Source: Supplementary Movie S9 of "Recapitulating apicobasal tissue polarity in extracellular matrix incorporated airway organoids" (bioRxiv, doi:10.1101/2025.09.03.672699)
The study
The authors build organoids from healthy-donor human bronchial epithelial cells mixed with microparticles of decellularized human airway matrix (dECM). The epithelium surrounds the matrix with its apical, ciliated side facing outward. They test cell types, organoid motility as a readout of cilia function, and cryopreservation.

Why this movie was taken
It belongs to a set (S7-S10) comparing organoids before freezing and 1, 3 and 7 days after thawing from liquid nitrogen. The file has no caption; from its order it is probably day 3 after thawing, but this is not confirmed. Mature organoids lie in culture medium on a flat-bottom well, without hydrogel. Single brightfield view, no fluorescent marker; organoids are the dark round bodies. Coloured lines are computed paths of individual organoids; colours only tell paths apart. Imaging was at 5 frames per second; the file has 300 frames, with a printed clock from 00:01 to 05:00 (min:s), about 1 s per frame. The scale bar is unlabelled; the matching figure gives 500 µm, which may apply here.

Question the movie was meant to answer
How, if at all, do organoids move at this time point in the cryopreservation test?

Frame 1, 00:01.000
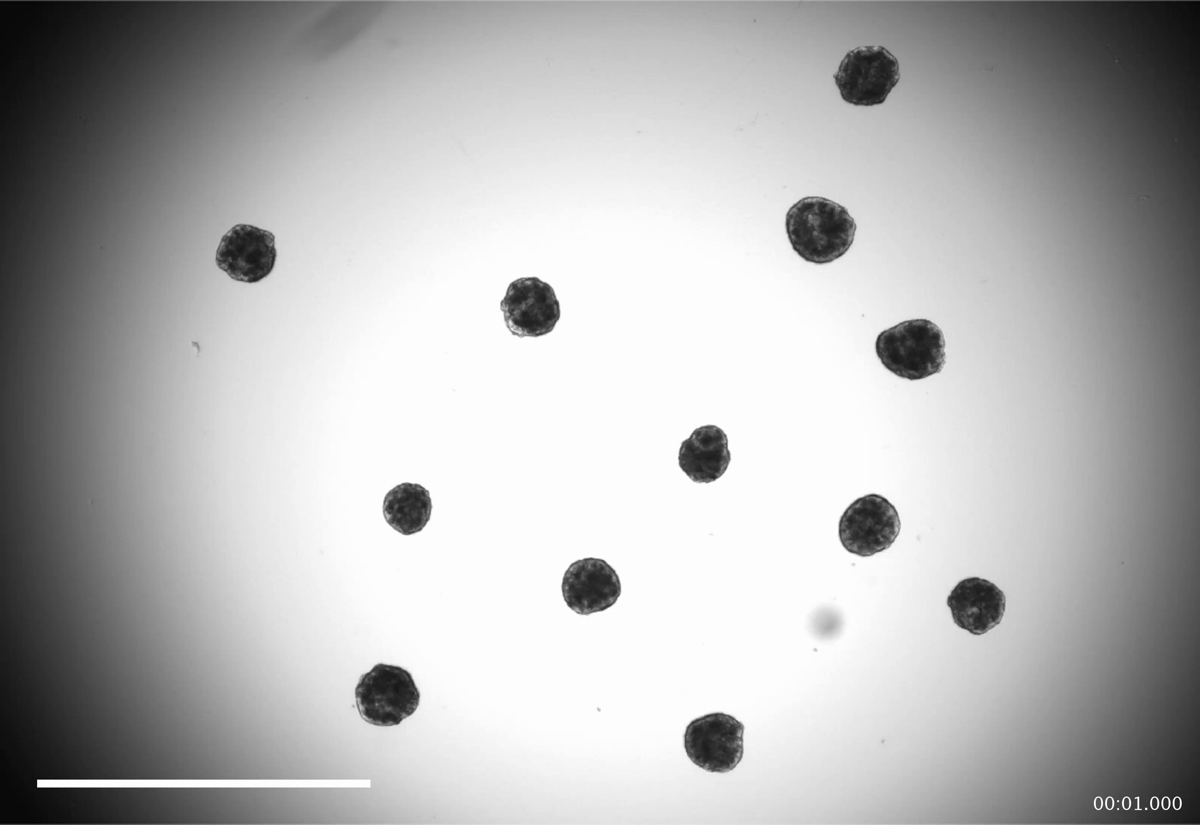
Each organoid is a small inside-out airway: human bronchial epithelium wrapped around decellularized matrix microparticles, with its apical surface toward the medium. In airway epithelium generally, multiciliated cells beat their cilia about ten times a second using ATP-driven dynein arms, and secretory cells supply the mucus that this beat clears. Here no tissue is anchored down, so the same force should push back on the organoid itself. Evenly spread, opposed beating would largely cancel, whereas uneven cilia coverage or aligned beating should leave a net thrust or torque, making the organoid travel, circle or spin. Motility therefore tests whether ciliated cells kept, or rebuilt, working axonemes and energy supply after freezing and thawing (probably day 3 here).

At the start, twelve separate organoids lie in the well, roughly 75–100 µm across if the bar is 500 µm. Their edges are smooth and continuous, with a thin paler rim that is probably the epithelium around a dense, mottled core of matrix and cells. I see no obvious fragmentation or shedding, which suggests the tissue has held together. One organoid is bilobed and a few are flattened or notched, asymmetries that could bias their paths. Cilia are not resolved and no tracks exist yet, so beating remains untested.

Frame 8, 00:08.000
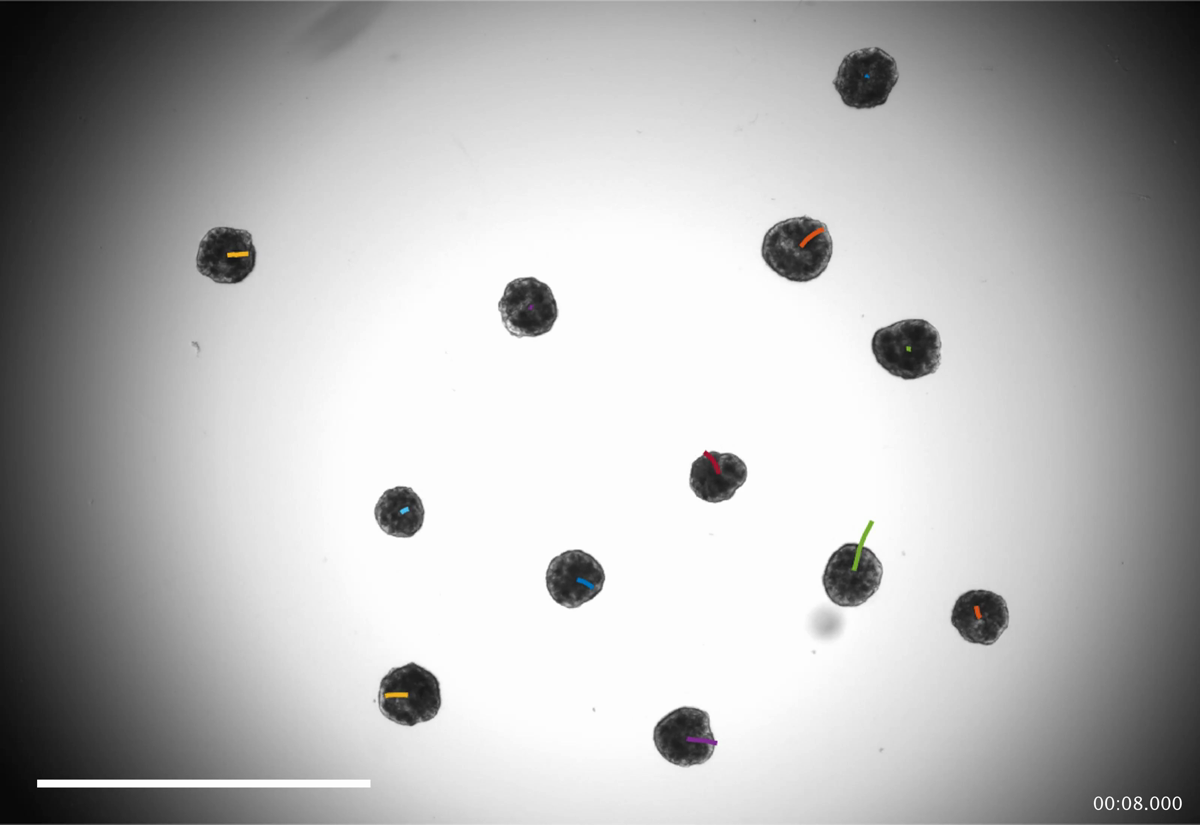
Most organoids are swimming from the first second, so their epithelium very probably carries beating cilia. Neighbours travel in different directions while nearby debris stays put, which argues against a shared current or settling. At this size, drag would stop an organoid almost at once if its cilia paused, so steady travel means continuous ATP-driven beating.

Thrust differs greatly between organoids. The fastest covers nearly its own diameter in 7 s (about 11 µm/s by the clock, if the bar is 500 µm), several others move at 3–7 µm/s, two at 2–3 µm/s, and three barely shift. The bilobed organoid drifts while its small lobe swings roughly 50° clockwise, so its cilia produce torque as well as thrust. The notched one glides with its notch trailing and hardly turns. The near-stationary three also keep their orientation; their beating may cancel out, their cilia may be sparse, or they may stick to the well.

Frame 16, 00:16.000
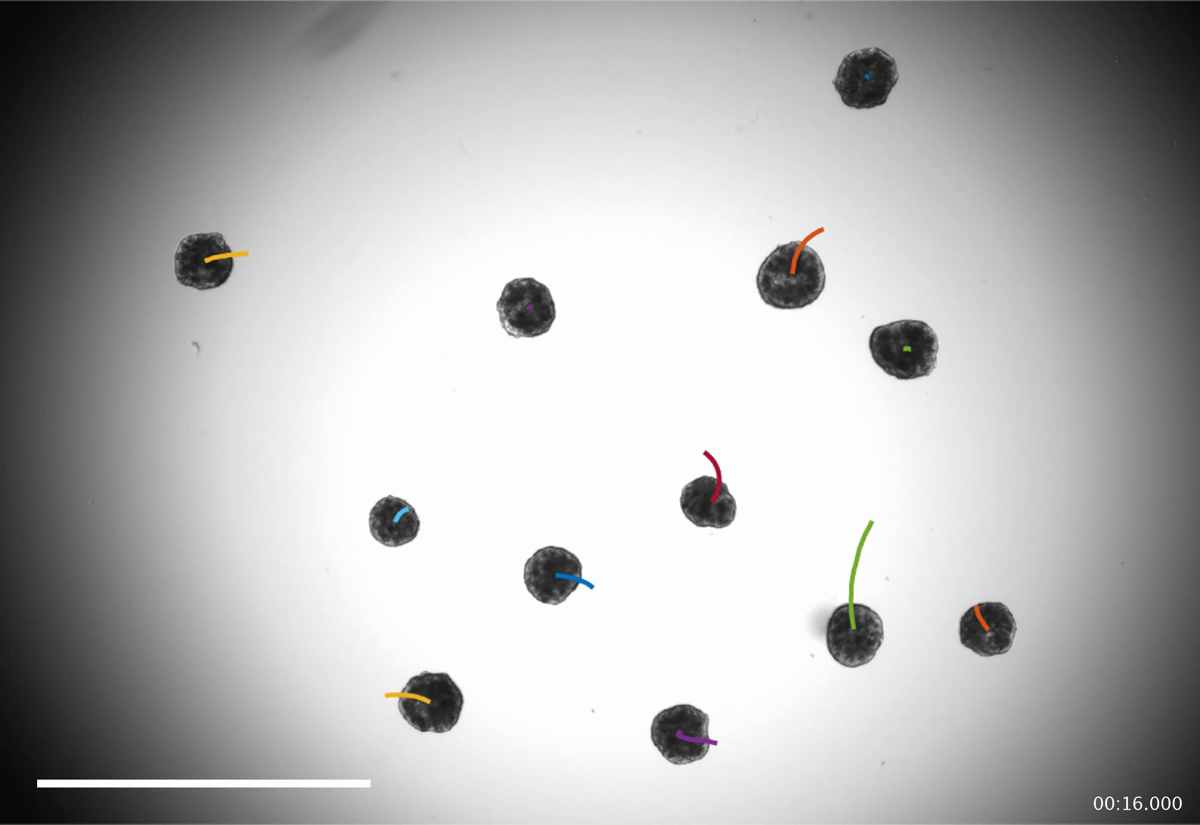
Several organoids now steer while they swim, which fits cilia whose push is fixed to the tissue: when uneven beating also twists the body, the thrust direction turns with it. The bilobed organoid shows this best. Its small lobe swings roughly 50–60° further clockwise, and its path bends clockwise by a similar angle. Other paths curve in opposite senses, so the turning comes from each organoid rather than from a shared swirl in the well.

The fastest organoid holds about 11 µm/s (if the bar is 500 µm), so its ciliated cells are sustaining their output. The notched organoid instead stops within about 4 s: it falls from about 6 to 1 µm/s and slides slowly back toward its notched side, although its body turns less than 10°. A turn of the whole body in the imaging plane therefore does not explain the reversal. Its beating may have weakened, its thrust may have tilted out of the plane, or its base may be dragging on the well; this view cannot separate these. The three near-stationary organoids shift by only a few micrometres at most and show no clear turning, so balanced, sparse or stuck cilia all remain possible.

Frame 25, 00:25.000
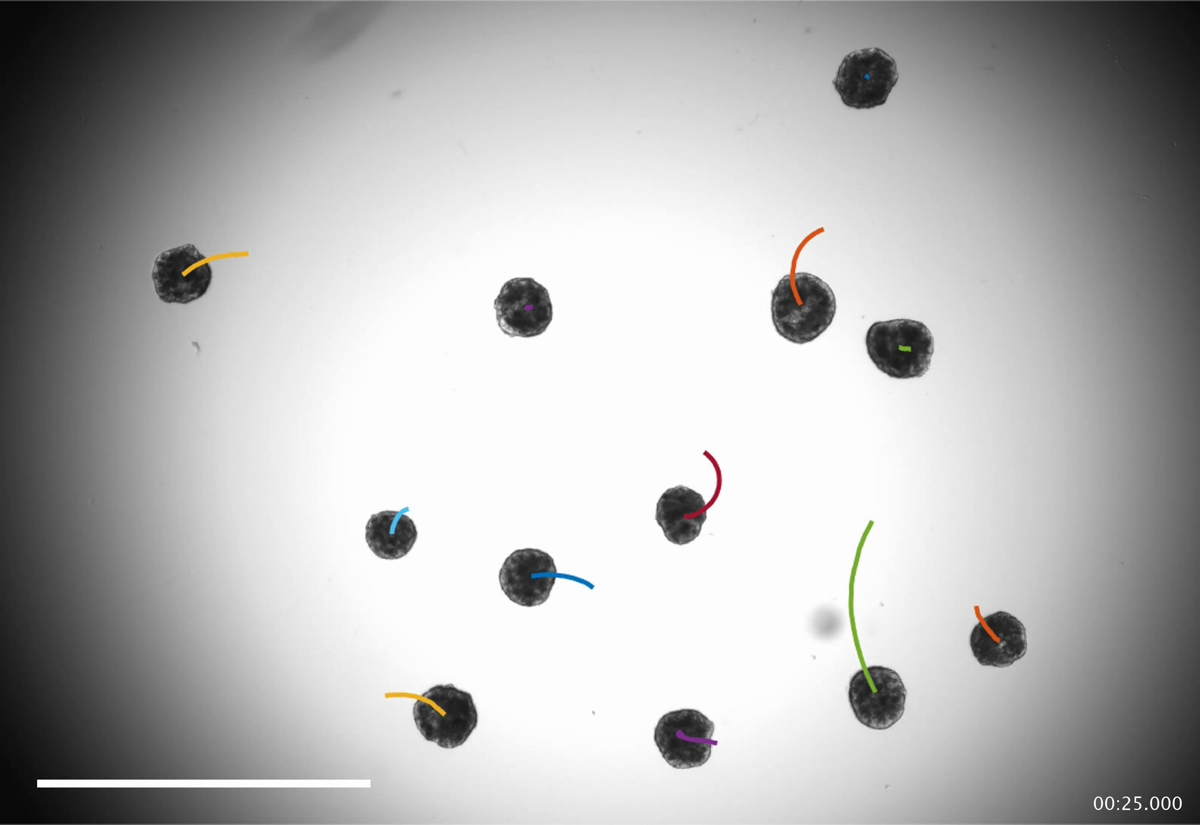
Each moving organoid keeps turning in its own direction, which suggests that cilia coverage and beat direction are built into the epithelium and stay stable over these seconds. In other ciliated tissues, basal bodies anchored in the cell cortex set beat direction; that probably applies here but cannot be seen. The bilobed organoid's small lobe swings roughly another 45–60° clockwise, and its path bends the same way at about 5–6 µm/s (if the bar is 500 µm). The fastest organoid instead curves gently counterclockwise, still at about 11 µm/s, so its thrust shows no sign of fading.

The notched organoid creeps at about 1 µm/s and swings onto a heading roughly 120° from its first one, while its body keeps nearly the same orientation. A switch to contact with the well or out-of-plane thrust could explain this without ciliary failure, but weakened beating remains possible. Of the three slow organoids, the flattened and central ones creep a few micrometres, arguing against complete adhesion; the third stays fixed.

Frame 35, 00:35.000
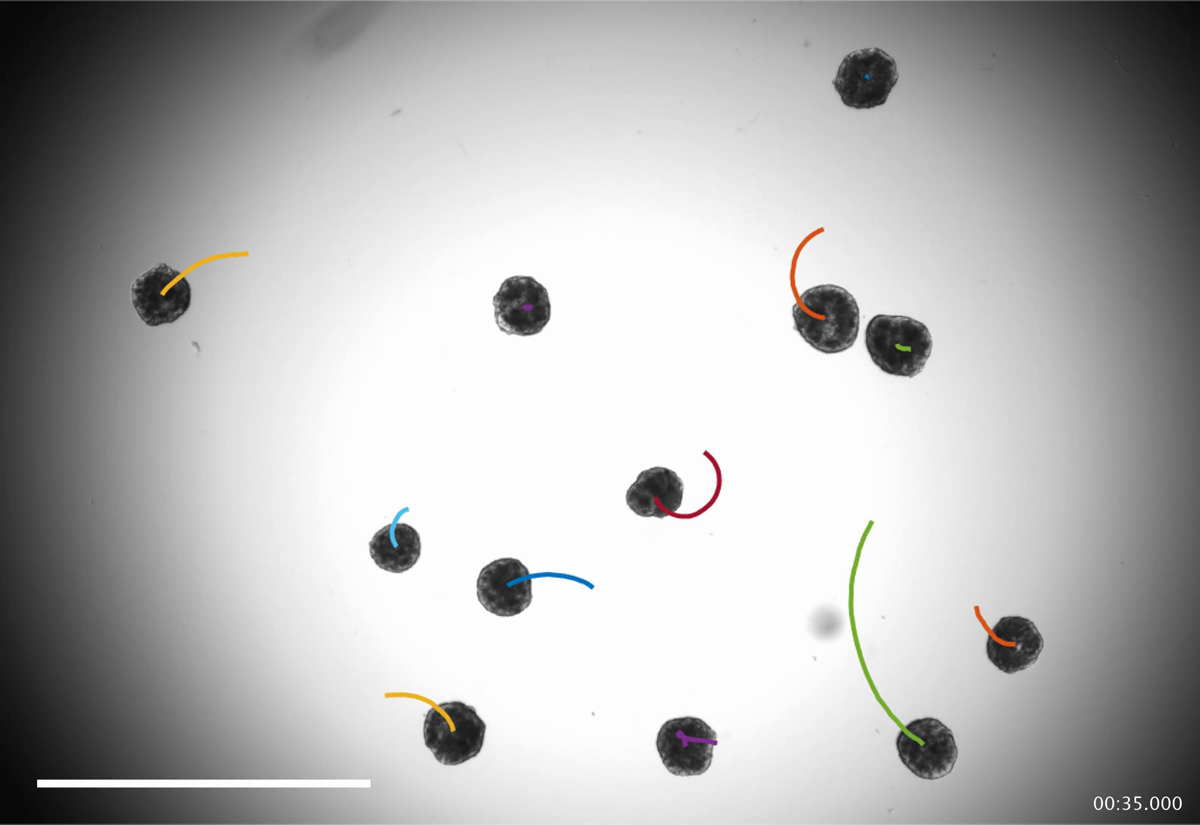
Six of the eight steadily travelling organoids curve counterclockwise and two clockwise. The sense differs within the group, so it probably reflects each epithelium's cilia layout. A weak shared handedness is possible, but eight are too few to tell. The bilobed organoid's small lobe swings another 65–70° clockwise and its path bends with it at about 5 µm/s (if the bar is 500 µm). Such coupled thrust and torque should drive closed circles, roughly one a minute if beating stays steady. The fastest organoid still covers 10–11 µm/s.

The large organoid beside the flattened one turns toward it, closing their gap from about 50 to 10–15 µm, near enough for their ciliary flows to interact. The flattened one still only creeps, so no strong push or pull shows yet.

The notched organoid holds its new heading at about 1 µm/s. This weakens permanent sticking or total ciliary failure as explanations for its stall; tilting or rolling may have redirected its thrust.

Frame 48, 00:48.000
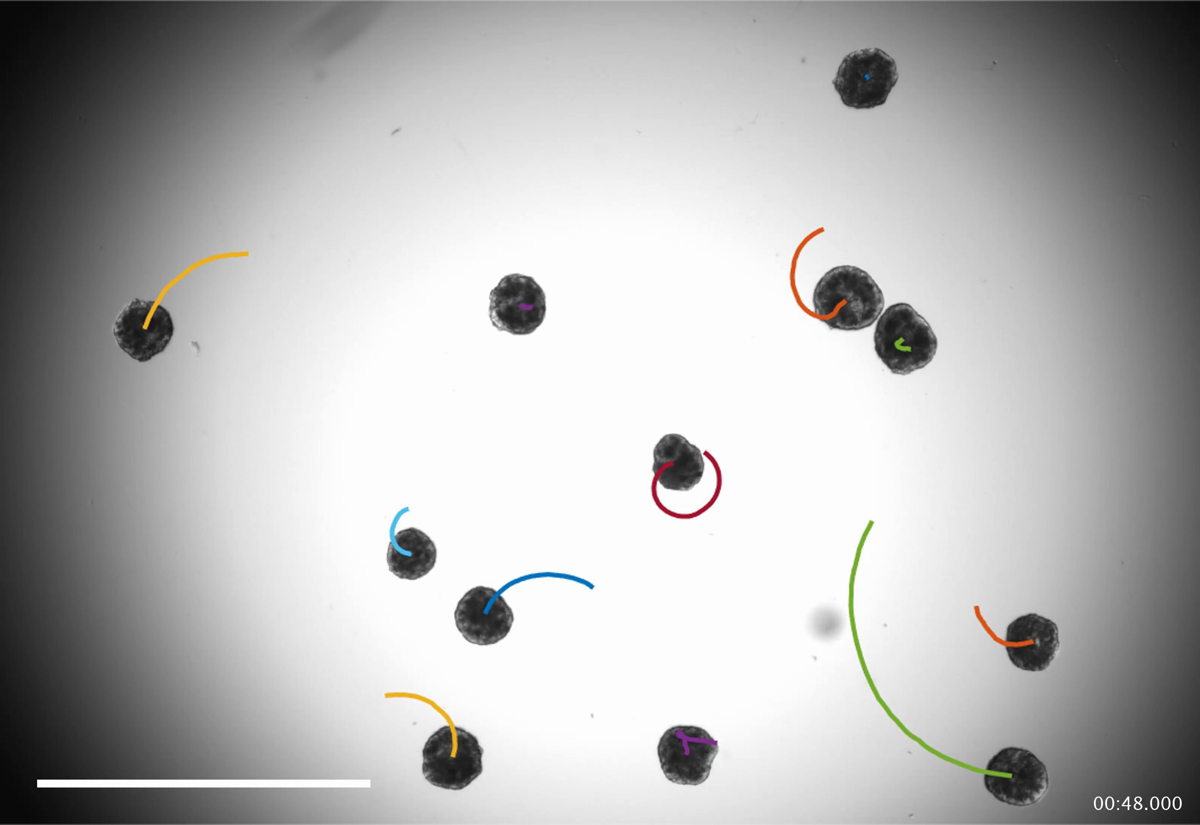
The bilobed organoid has almost closed a circle about 90–100 µm across (if the bar is 500 µm), the path predicted if its cilia deliver steady thrust and torque together. Its small lobe swings roughly 80–90° further clockwise, and at about 5 µm/s a full lap should take about a minute. The fastest organoid still covers about 11 µm/s, and all eight steady swimmers keep their turning sense, so beating and its layout look stable over this interval.

The large organoid now reaches its flattened neighbour and stays in apparent contact for about 10 s. It bends sharply along the neighbour's side at about 3 µm/s, while the flattened organoid shifts only about 10 µm but turns about 40° clockwise, roughly twice as fast as just before. Ciliary flow in the narrow gap or direct rubbing could turn both, although the large one was already curving counterclockwise. They have not visibly fused.

The notched organoid continues on its new heading at about 1 µm/s, consistent with redirected thrust. The outermost slow organoid remains fixed.

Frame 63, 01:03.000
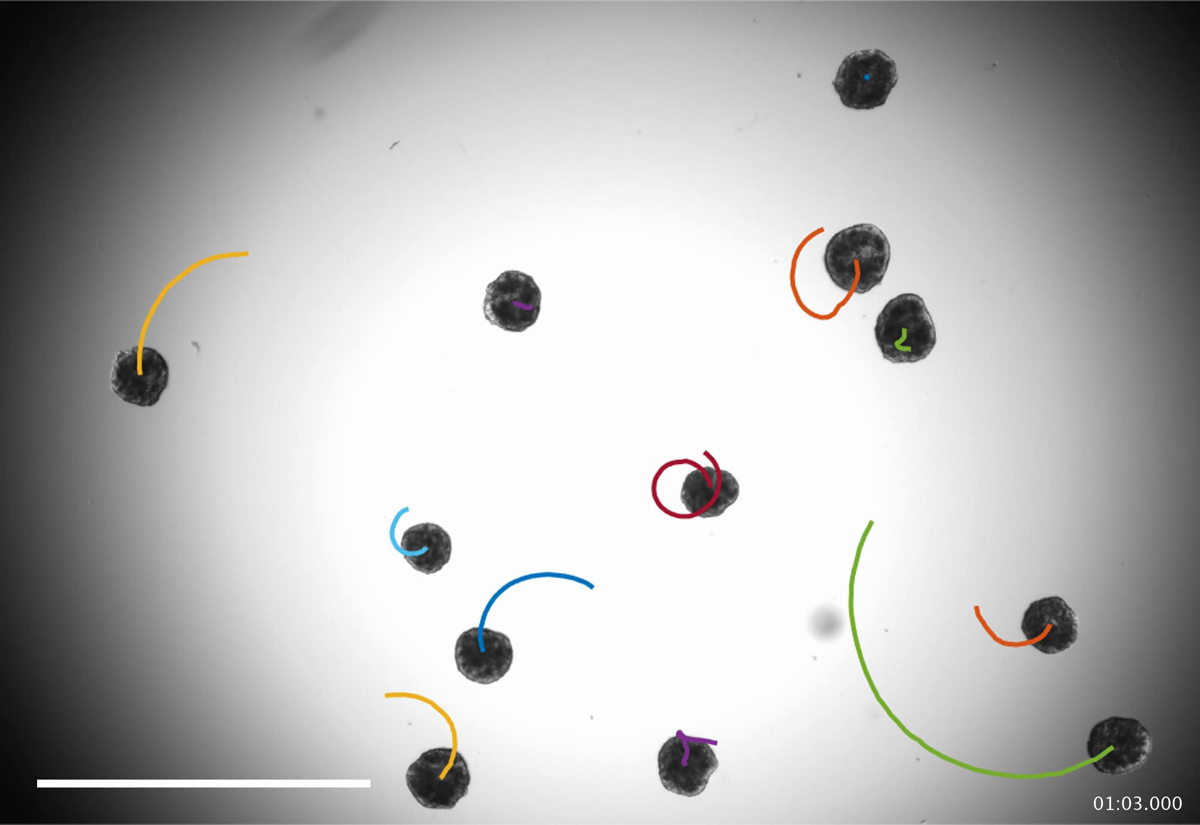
The bilobed organoid completes its first lap in about a minute, as predicted if its cilia deliver steady thrust and torque. Its small lobe swings roughly another 100° clockwise, and at about 5 µm/s (if the bar is 500 µm) it starts a second turn some 15–20 µm inside the first. That slight mismatch could reflect small changes in beating, tilt or drag from the well.

The large organoid slides past its flattened neighbour and leaves at 4–5 µm/s, reopening a gap of roughly 30 µm. The two epithelia therefore did not form a lasting attachment, and its cilia kept driving it counterclockwise. The flattened organoid shifts about 15 µm the same way as it departs; ciliary flow may have drawn it along, but its own weak thrust could do the same.

The fastest organoid still holds about 11 µm/s, and all eight swimmers keep their turning sense. The notched one continues at about 1 µm/s, while the outermost slow organoid stays fixed, its ciliary activity still unresolved.

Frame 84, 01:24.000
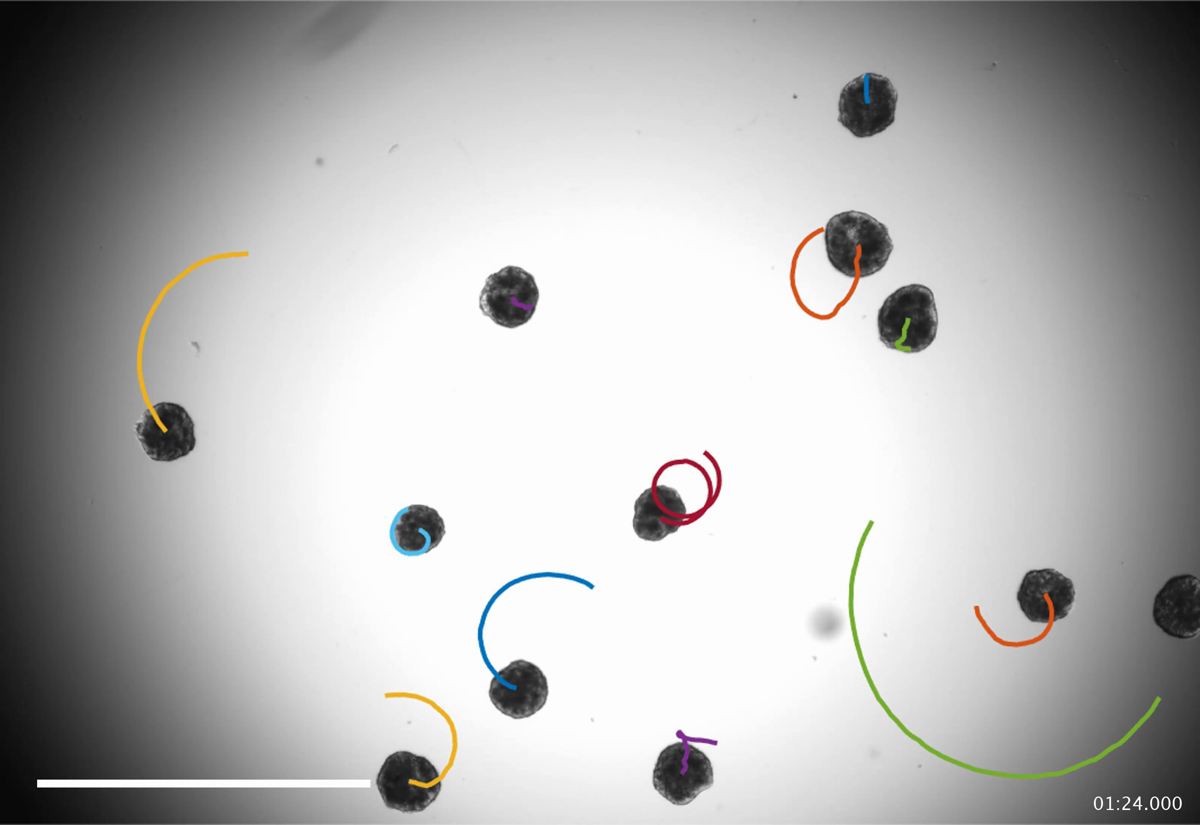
The outermost slow organoid, fixed for the first minute, begins to travel, so it was not permanently stuck to the well. It moves almost straight for about 40 µm, reaching roughly 2 µm/s (if the bar is 500 µm), and its body starts to turn, about 20° counterclockwise. Detachment or tilting may have freed ciliary thrust and torque that were already there. However, two free particles, one beside it and one across the well, drift the same way at 1.5–3.5 µm/s, so local flow could contribute, even though the large organoid moves in the opposite direction.

The large organoid slows abruptly from about 5 to 1 µm/s soon after leaving its flattened neighbour, which follows at nearly the same pace. Their ciliary flows may still be coupled, but the flattened one's own weak thrust could suffice.

The bilobed organoid turns another 130–140° clockwise at nearly 5 µm/s, continuing its second lap. The fastest sustains about 11 µm/s until it is partly cut off by the field edge, where its track stops although it keeps swimming. The notched organoid slows below 1 µm/s again, so its thrust remains unsteady.

